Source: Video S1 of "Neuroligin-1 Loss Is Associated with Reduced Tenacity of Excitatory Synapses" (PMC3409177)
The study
The authors grow primary cortical neurons from newborn Neuroligin-1 (Nlgn-1) knockout mice and wild-type littermates. Nlgn-1 is a postsynaptic adhesion molecule. They express fluorescently tagged synaptic proteins from lentiviral vectors and use long live imaging to follow the amount of each protein at individual synapses.

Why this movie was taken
It is the full time-lapse of an example region used to show how single puncta are tracked and measured. It shows dendrites of one Nlgn-1 knockout neuron, 23 days in vitro, expressing the postsynaptic scaffold protein PSD-95 tagged with EGFP (grey levels). Most bright puncta are taken to be postsynaptic densities of excitatory synapses. Single panel, confocal; each frame is a maximal projection of 6 sections 0.8 µm apart, smoothed with a 3×3 filter. 112 frames, 10 min apart, about 18.5 h; cycle number and time of day are printed at top left. Four coloured squares (magenta, blue, red, green) follow four tracked puncta. No scale bar; 7 pixels are about 1 µm at the acquisition resolution.

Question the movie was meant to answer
How constant is the PSD-95:EGFP fluorescence of individual puncta over many hours?

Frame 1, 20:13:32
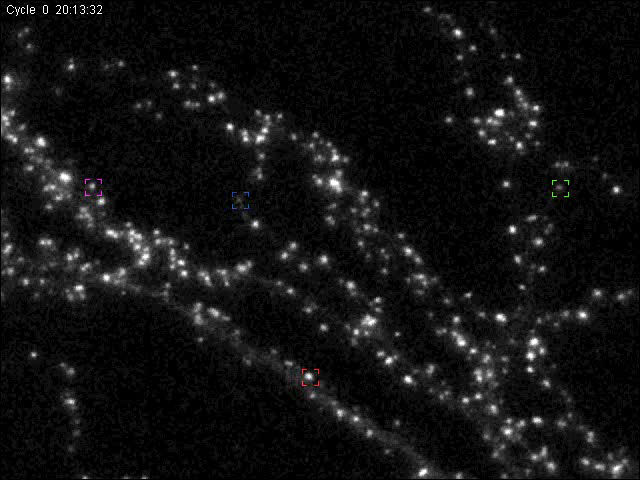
These dendrites belong to a mature cortical neuron that holds hundreds of excitatory synapses despite lacking Neuroligin-1, as the PSD-95:EGFP puncta crowding nearly every branch show. PSD-95 is a scaffold beneath the postsynaptic membrane that binds glutamate receptors, through partners such as stargazin, and adhesion molecules, including the tail of Neuroligin-1. Other work shows that each density is a dynamic assembly: scaffold molecules leave and are replaced over minutes to hours, so a synapse keeps its size only if gain and loss balance. The movie asks how well single synapses hold that balance for about 18 hours without this adhesion molecule.

At the start, scaffold content already differs widely between neighbours on the same branch, from intense puncta to barely detectable ones. Many puncta sit to the sides of the dendritic axis, probably on spines, while a faint continuous glow fills the shaft of the long lower dendrite, probably scaffold not bound in densities. The tracked set samples this range: a bright punctum on that lower dendrite, a moderate one beside a crowded branch, and two very faint ones in sparse regions, which could be small, weakening or nascent synapses. One frame cannot tell which. In crowded stretches, projection may merge neighbouring synapses into one punctum.

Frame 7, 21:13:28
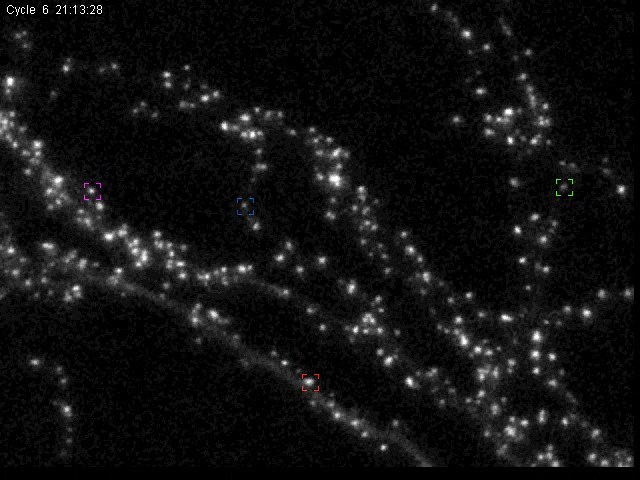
Most synapses keep their place and roughly their share of scaffold over this hour: the PSD-95:EGFP puncta can still be matched along nearly every branch, and the tracked density on the long lower dendrite stays bright. Because other work shows scaffold molecules exchanging during such intervals, this probably reflects near-balanced gain and loss rather than a frozen structure.

That balance looks looser at some sites. The faint tracked punctum in the sparse central gap becomes more compact and distinct toward the end, while its brighter neighbour dims; local scaffold redistribution is possible, but so are independent changes. A bright punctum in the crowded stretch where the lower dendrite emerges fades over about 20–40 minutes, which could mean scaffold loss or movement of the synapse. The shaft glow also grows clearer, so a small focus change may contribute to these differences. Small shifts in spacing between neighbours suggest that spines or dendrites flex while keeping their densities.

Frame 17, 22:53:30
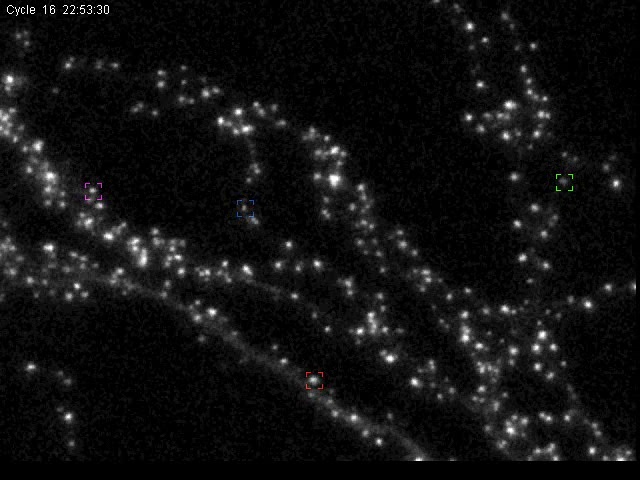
Over these 100 minutes the neuron holds on to nearly all its excitatory synapses while they shift position on and around their branches. The tracked density on the long lower dendrite stays bright, the one beside the crowded branch stays moderate, and both faint ones stay faint, so the ranking of scaffold content persists without Nlgn-1.

Motion is the clearer change. A punctum lying apart from the dense group on the upper branches moves steadily toward that group, by nearly 2 µm, and ends brighter. Its spine or supporting branch has probably moved, since neighbours shift much less; the brightening could be scaffold gain or better focus. In the crowded lower-left stretch, a compact bright group loosens into separately visible puncta, more likely through rearrangement of existing synapses than through formation of new ones.

The brighter neighbour of the faint central punctum goes on dimming, by roughly another sixth, while the central one gains nothing. That weakens my earlier suggestion of scaffold passing between the two; the neighbour is more likely losing PSD-95 or sinking in depth on its own.

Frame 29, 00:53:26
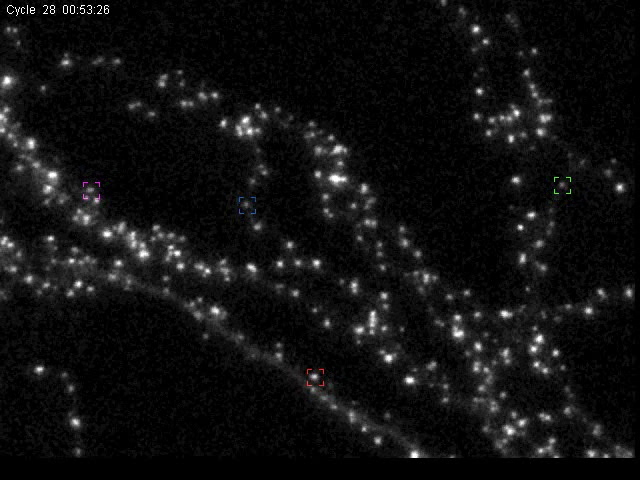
The synapses continue to hold their places and most of their scaffold, while a few single densities drift slowly in content. The tracked density beside the crowded branch loses roughly a tenth of its signal over the two hours but stays well above the faint pair. The bright one on the long lower dendrite weakens by about the same fraction. The punctum next to the crowded-branch one barely changes, and so do most densities in the field, so uniform bleaching or a tilt of that whole patch explains little; slow local loss of PSD-95 or a small depth shift of each spine could. The two faint densities remain detectable without clear growth, so a synapse with little scaffold can persist for hours.

Movement continues. A lone faint punctum at the upper left drifts toward the nearby thick branch while its neighbours barely move, probably carried by a long spine or thin process. The isolated lower-left branch shifts as a unit, which suggests movement of the whole dendrite and not of single spines.

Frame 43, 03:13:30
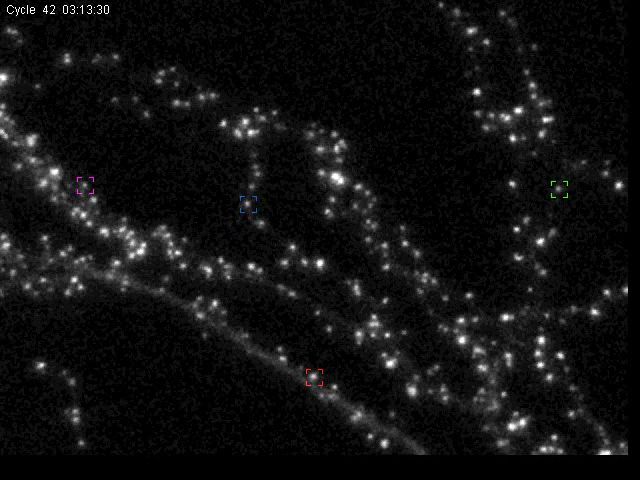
Nearly all synapses persist, but neighbours on the same branch are now changing scaffold content in different directions. On the thin branch below the faint right-hand tracked synapse, one density dims by about a third, a second brightens by nearly half, and a third brightens briefly, then elongates and returns near its starting level. Bleaching would not produce this mix, so local gain and loss of PSD-95 is likely, though small depth shifts of single spines remain possible.

The tracked densities diverge too. The faint central one brightens from about 02:00 and ends roughly half again as strong, and the right-hand one rises by about a third. The one beside the crowded branch loses about a fifth, so the central one now equals it, while the one on the lower dendrite holds. The density ending a short row on the middle branch also begins a steady rise from about 01:30.

Clusters rearrange. A stacked group on the middle branch loosens into separate puncta over the first hour or so, and the brightest punctum midway along the isolated lower-left branch gives way to a dimmer pair. Spine movement separating overlapping synapses could explain both; a dividing density is possible but not shown. The lower dendrite's shaft glow grows clearer, probably partly through a change in its depth.

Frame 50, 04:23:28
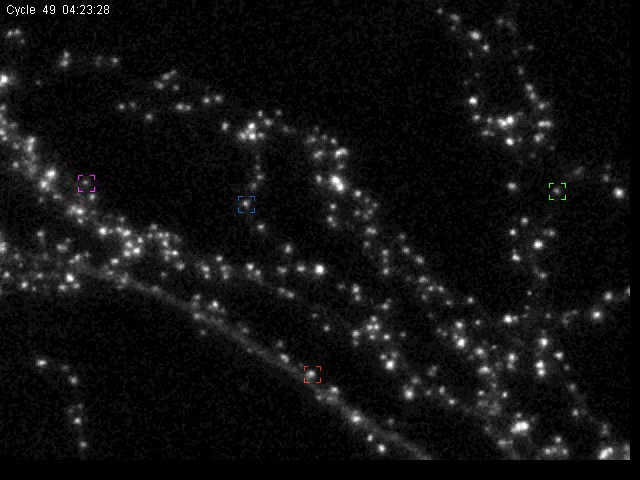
Individual synapses keep adjusting their scaffold content without being lost. The central tracked density holds the gain it made earlier, with only a single low reading at 04:13, so it has kept a higher scaffold level for more than an hour and not merely fluctuated; a spine that moved in depth and stayed there could look the same. It is now brighter than the density beside the crowded branch, which sits at its lowest level, about 30% below where it stood the previous evening. The right-hand one slips slightly from its recent peak and stays weak, while the one on the long lower dendrite stays bright.

At the end of the short row on the middle branch, the strong density keeps brightening, by roughly a sixth here, and pulls ahead of its neighbours, a probable local gain in scaffold.

Elsewhere synapses draw together: bright puncta on the upper right branches become a tighter group, and a pair on the lower right becomes almost one spot. Moving spines probably bring these densities into overlap, so the brighter merged spots need not mean added PSD-95 or fused synapses.

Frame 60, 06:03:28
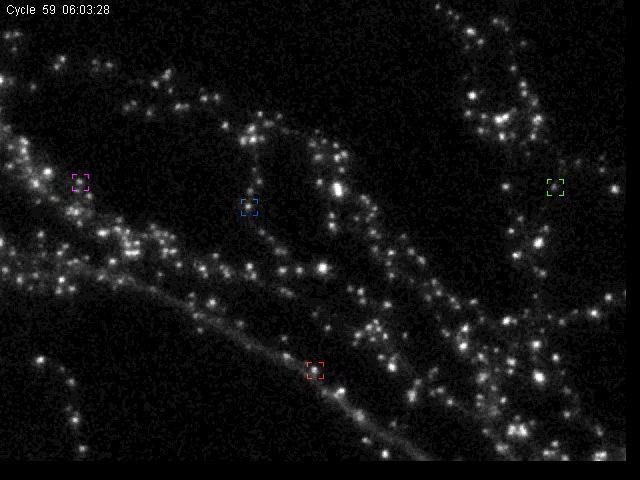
The synapses slide past one another while keeping their separate densities, which supports spine movement as the cause of the earlier mergers. The lower-right pair that had become almost one spot resolves again into at least two densities within about 50 minutes, so those synapses had overlapped and not fused. Nearby, two stacked densities stay distinct for most of the interval, then collapse into one strong spot by about 05:43. Overlap is again the likeliest reason, though loss of one partner cannot be excluded yet. On the middle branch, a crowded group opens into a small ring of separate puncta.

Scaffold content also moves. The tracked density beside the crowded branch turns around at about 05:15 and regains roughly 30% by 06:03, so its earlier decline was reversible and not bleaching. The central one creeps higher, the one on the long lower dendrite strengthens slightly, and the right-hand one fades back toward its starting level. Changes in opposite directions again point to each synapse setting its own PSD-95 content or depth. The strong density ending the short row on the middle branch keeps its lead throughout, so its gain looks more durable than a flicker.

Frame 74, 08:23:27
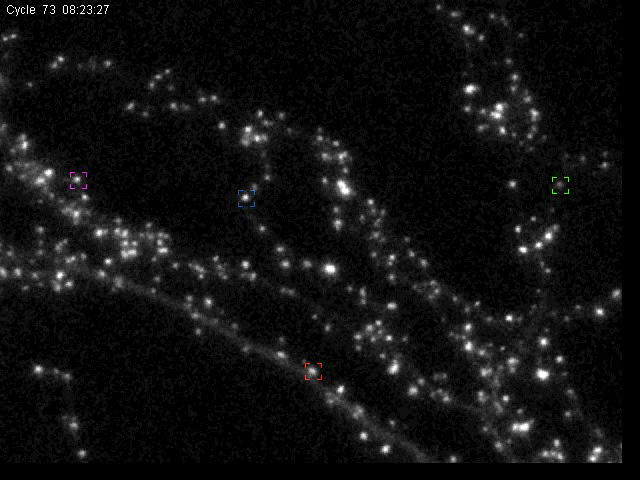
Two of the tracked synapses go on gaining scaffold while the right-hand one does not, so PSD-95 content is being set synapse by synapse. The density beside the crowded branch continues its recovery, is clearly distinct by about 06:53, and ends about a quarter brighter than at 06:03 and above its level at the start of the recording. The central one also ends brighter; having risen or held since about 02:00, it looks like a lasting gain and not a fluctuation. The right-hand one stays faint, and the one on the long lower dendrite stays bright, if anything slightly stronger.

On the thin branch below the right-hand synapse, one strong density elongates by about 07:13 and resolves into a short row of smaller puncta. Overlapping spines moving apart probably explain this, although a splitting density remains possible. A strong lower-right punctum briefly shows two parts around 06:53–07:13, then looks single again, consistent with two synapses in shifting overlap. The density ending the middle row keeps its lead and still brightens, strengthening the case for a lasting gain.

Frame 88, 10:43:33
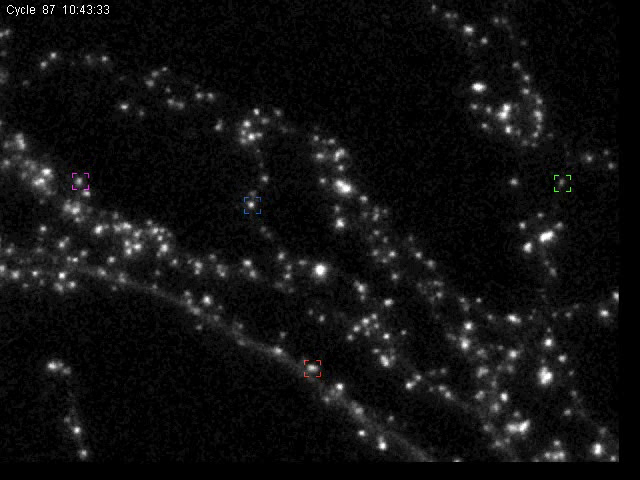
The neuron keeps rearranging where its synapses sit more than how much scaffold they hold. On the thin branch below the right-hand tracked synapse, the row of small puncta draws together from about 09:33 into a bright elongated spot. This regrouping favours shifting overlap over the splitting density I left open earlier. The strong lower-right punctum likewise lengthens again.

The two densities at the top of the isolated lower-left branch steadily approach each other while the branch's lower end barely moves, so the pull is local, perhaps a spine or thin process retracting or swinging. The central tracked density, now as bright as the one beside the crowded branch, slides along with a small neighbour while puncta beyond them move much less.

Scaffold content mostly holds. The density ending the middle row stays dominant, the one on the lower dendrite remains clear, and the right-hand one persists weakly. The one beside the crowded branch looks softer only at the end, so its recovery is not overturned. One strong punctum below the middle cluster dims modestly, possibly through scaffold loss.

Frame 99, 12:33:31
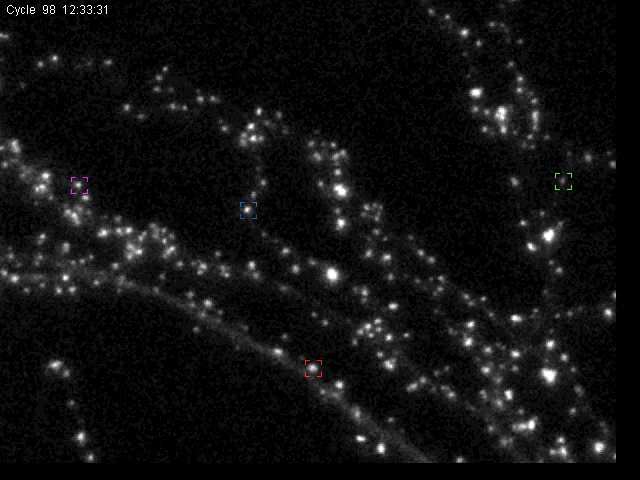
The strongest density on the middle branch is probably not a single stable synapse. By 11:23 it stretches along the branch, shows two lobes around 11:33, then is compact again by 11:53 and stays bright while sliding toward the far end of its row. Two closely apposed densities moving in and out of overlap would explain this, as would one large density briefly changing shape. The total signal is much the same whether the site looks double or single, and the whole row carries nearly twice the signal it had at 00:53. Overlap of the row's visible members therefore cannot account for the gain, though it may be shared between two densities or come partly from synapses moving in from other depths.

The elongated spot on the thin branch below the right-hand tracked synapse also becomes more compact, fitting continued spine movement.

Meanwhile the tracked synapses hold their levels. The density beside the crowded branch and the central one stay distinct and about equally bright, the lower-dendrite one is the brightest of the four and the right-hand one the faintest. Scaffold content thus persists through this motion without Nlgn-1, although overlap makes individual measurements uncertain.

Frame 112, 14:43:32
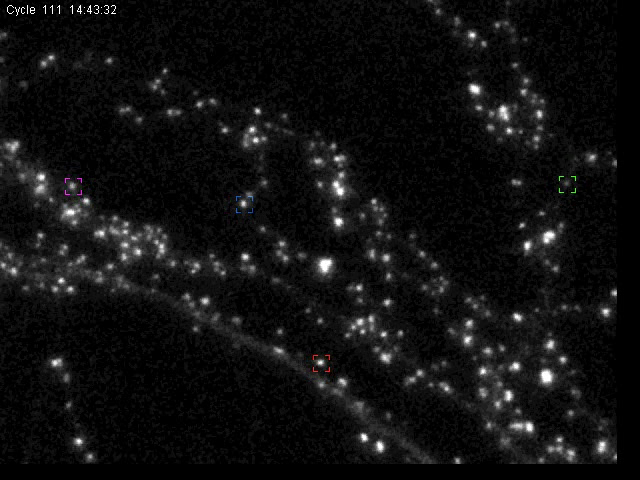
The synapses finish the recording still moving on their branches while most keep their scaffold. The tracked density on the long lower dendrite jumps by about 1 µm between 13:33 and 13:43, outward and along the shaft, while neighbours on the same dendrite hardly move. It stays bright and compact, so it probably sits on a spine head that swings or extends and carries its PSD-95 along.

The dominant middle-branch density lengthens around 14:03, and at 14:33 a smaller density stands clearly apart beside it before the two close up again into an irregular, intense spot. Such a quick separation favours close synapses in partial overlap over one density changing shape. At the lower right, an elongated bright spot opens into a short row, probably synapses moving apart.

The density beside the crowded branch ends slightly softer but keeps most of its recovery, well above its early-morning low and a little above its starting level. The central one stays distinct, about two and a half times its first level, and the right-hand one ends at its faintest. Over 18.5 hours without Nlgn-1, all four persist, yet they do not hold constant scaffold levels: the central one changes most. Without a wild-type movie, these changes cannot be attributed to the missing protein.

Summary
Excitatory synapses of this Nlgn-1 knockout neuron keep PSD-95 in separate scaffolds whose molecules, other work shows, turn over continually (PMC2693930). Persistence therefore probably requires gain and loss to stay nearly matched at each site. At 20:13 neighbouring densities already differ widely in scaffold content, and most branches stay densely populated until 14:43. The four tracked densities all persist but follow different courses. The one beside the crowded branch falls by about 30% to a low near 04:00, recovers from about 05:15, exceeds its starting level by 08:23 and ends only slightly lower. The central one starts barely visible, rises from about 02:00 to 08:23 and then holds about two and a half times its first level. The right-hand one peaks near 03:13, about a third above its start, and ends at its faintest. The lower-dendrite one dips by about a quarter by 00:33 and recovers. Densities also slide, overlap and separate within an hour, probably as spines move. A few sites, notably on the middle branch, brighten strongly from about 01:30 onward.

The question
The fluorescence of individual puncta is constant over an hour but only moderately so over many hours. Among roughly a hundred densities that could be followed throughout, brightness correlates almost perfectly with its starting value after one hour (about 0.98), and less after 4.5 hours (0.92), 12 hours (0.76) and 18 hours (0.63). By then about a third have changed by more than 30%, some up and more down, while the typical density has lost about a tenth. The 20:13, 04:23, 08:23 and 14:43 frames show the tracked courses best. Opposite changes argue against uniform bleaching or field-wide focus drift as the sole cause. The answer is partial: crowded stretches are hard to follow, the brightest spots saturate the display, and overlap or local depth changes can alter brightness. In other cultured networks individual synapses also drift, even with activity blocked (PMC2693930). Without a wild-type movie, this one cannot show whether losing Nlgn-1 makes the content less constant.

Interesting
First, a few sites pull ahead: the one ending the middle row, one on the thin branch below the right-hand tracked synapse, and one at the lower right. The signal in and around each roughly doubles or more by 14:43, while the typical density does not grow. Twin shapes and brief separations suggest stacked synapses, yet overlap of the visible middle-row members cannot explain its doubling. This could be selective scaffold gain or synapses moving in from other depths. Super-resolution imaging with a second postsynaptic marker, with and without activity block, would help separate these.

Second, the central density grows from barely detectable to distinct over about six hours and stays there. It may be a young synapse maturing, or an old one regaining scaffold or moving into focus. I am moderately confident of real gain. Imaging with a presynaptic marker and a volume fill, followed by glutamate receptor staining, would test it.

Third, the lower-dendrite density sits just beside the shaft for most of the recording, then steps about 1 µm within one 10-minute interval at about 13:40, still compact. Spine extension or swinging could carry a whole scaffold without dispersing it. The displacement is clear, but the spine is not visible. A membrane label, with acute actin inhibition, would test this.

